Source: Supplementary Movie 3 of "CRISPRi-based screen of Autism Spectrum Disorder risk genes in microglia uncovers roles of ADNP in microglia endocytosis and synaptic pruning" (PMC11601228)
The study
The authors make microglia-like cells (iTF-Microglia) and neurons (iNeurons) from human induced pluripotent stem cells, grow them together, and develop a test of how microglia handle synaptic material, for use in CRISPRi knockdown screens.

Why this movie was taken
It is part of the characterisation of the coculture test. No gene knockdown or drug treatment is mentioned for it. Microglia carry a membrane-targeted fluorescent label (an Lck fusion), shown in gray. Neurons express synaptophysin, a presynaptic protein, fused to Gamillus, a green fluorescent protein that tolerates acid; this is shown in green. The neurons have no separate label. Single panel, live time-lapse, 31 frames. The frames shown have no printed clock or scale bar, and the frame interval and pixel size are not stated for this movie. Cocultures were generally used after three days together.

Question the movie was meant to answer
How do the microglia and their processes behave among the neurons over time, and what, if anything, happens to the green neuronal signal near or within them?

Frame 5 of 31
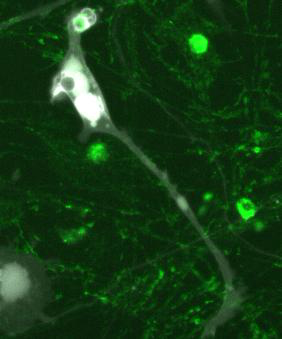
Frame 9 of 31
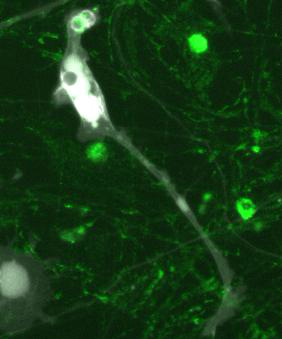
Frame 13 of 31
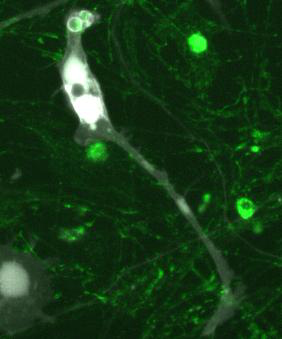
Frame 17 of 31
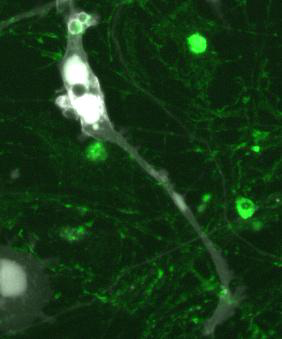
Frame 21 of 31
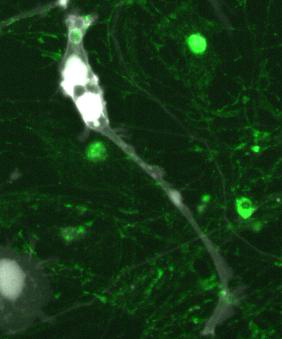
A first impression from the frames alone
A small synaptophysin punctum is joined by Lck membrane and then shifts outward. Seen: an Lck-rich spot approaches a Gamillus punctum, joins it by about frame 21, and the compact double-positive spot later shifts toward the process end while nearby neurites stay put. Known: microglia in brain slices can nibble presynaptic pieces (PMC5964317). Inference: this is the best candidate for a nibble during the movie. The outward drift could be cargo transport, movement of a surface-held piece with the membrane, or traction on a still-attached bouton. The last would be pulling rather than eating.

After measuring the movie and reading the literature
Microglial membrane spot merges with synaptic punctum, then shifts
In one process of one human microglia-like cell, a small knot of membrane came to overlap a speck of green presynaptic label and then moved roughly 2–3 micrometres away from the cell body, probably with some of the green; whether the speck was eaten, held on the surface or pulled cannot be told from this movie.

Two things cannot be tested here: whether the green speck is inside the microglia, and whether it is still joined to a neurite. The rest concerns one event in one cell.

Microglia take up presynaptic material, and the authors show this same cell carrying cup-held synaptophysin toward its soma. The first reader pointed to a smaller event at the other end of the cell.

The membrane spot is real. It emerges in the Lck signal by frames 3-5, before overlapping the punctum, and brightens nearly threefold. The green punctum stays put until about frame 20 while the gap falls from 10 pixels to under 3; two lobes become one at about frame 21. This need not be a spot seeking a synapse: the process edge itself sweeps 8-10 pixels left.

From frame 24 to 30 the merged spot moves about 6 pixels down and 5 left, slipping slightly back in frame 31. The surrounding sheet moves only (+1,-2) and nearby green structures at most 1 pixel. Drift or passive carriage does not explain it all. The neck thins and the upper sheet separates meanwhile.

Whether green travels too is harder. Colour is stored in coarse blocks, so the late double-positive look is not evidence by itself. A coarse-colour fit finds loss at the old site with gain at the new one. This joint change appears in 0 of 127 other block pairs and 0 of 14 earlier windows at the same place. At the movie's measured JPEG quality, a staying or vanishing speck does not produce it, while one moving in part does. Against this, frames 25 and 26 show the opposite sign, 2 of 14 no-event windows show as large a gain alone, much variance is unfitted, and the simulation assumes an unchanging background. Partial transfer is probable, not proven.

I favour a membrane focus at a remodelling neck that overlaps the speck and moves with part of it. An internal nibble, a pull on an attached bouton (a faint beaded line would suit it) and coincidence in projection all remain; Movie 2 has Lck spots without evident green.

Movie 2 shows one punctum entering a ruffling cluster and, by eye, no outward step. Presynaptic nibbling within minutes is known in slices, with cargo moving inward. What is left as new is one outward displacement of unknown cause. Raw separate channels with depth would settle transfer; a neuronal membrane label would settle pulling.

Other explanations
1. Internal cargo after a nibble, about 20%. For: spot moves about 4-5 px relative to its sheet; cups occur in this cell (Fig. 2E). Against: no rim or lumen resolved; direction is away from the soma, while the paper's cup green moves inward, y 20->46.
2. Traction on an attached bouton, about 10%. For: a faint beaded line runs from the left cluster past (286,220) to the spot in late frames. Against: the cluster moves at most 1 px; beads may be unrelated.
3. Projection coincidence: the Lck knot passes over the punctum and another green change in the reshaping process mimics transfer, about 13%. For: Lck spots without evident green in Movie 2; no-event gains in this block; frames 25-26. Against: joint signature 0/127 and 0/14.
4. Drift, bleed or compression alone, about 2%: against, patch shifts, lamella slope and quality-75 simulation.

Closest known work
Nearest: PMC11601228 (source, opened) and its published version PMC12339388 (opened in passages, same Fig. 2D,E legends): same cells and labels, punctum taken into a cup and moved toward the soma. New here: a smaller overlap at the far end with outward movement, 1 event, ingestion unproven.
PMC5964317 (opened): mouse slice microglia, 11 presynaptic engulfments, often <3 min, material left behind; the example moves toward the soma. Same: small presynaptic piece, minutes. Differs: 3D stacks, inward, no cups.
PMC7963485 (opened in passages): Xenopus axon trogocytosis, synaptophysin-pHtdGFP uptake over days; no outward step in the passages read.
PMC7619603 (opening only): human iPSC microglia, contact-dependent trogocytosis of alpha-synuclein.
One search for bouton pulling by microglia gave no close match in titles and openings.

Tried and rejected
First tracker started wrong and followed a faint rib; redone. Pixelwise late green rejected as a readout because of 16-px chroma blocks; replaced by a coarse fit. The earlier null of 254 block pairs overlapped; replaced by 127 non-overlapping pairs, and by temporal windows. Free-position fit alone rejected as proof: its rms gain is common (66/127). Compression as the sole cause tested by simulation at the measured quality. Whole-sheet drift tested. Positive control: the paper's upper cup green tracks inward as published. The mid-process varicosity track may hop and was not used as a motion marker.

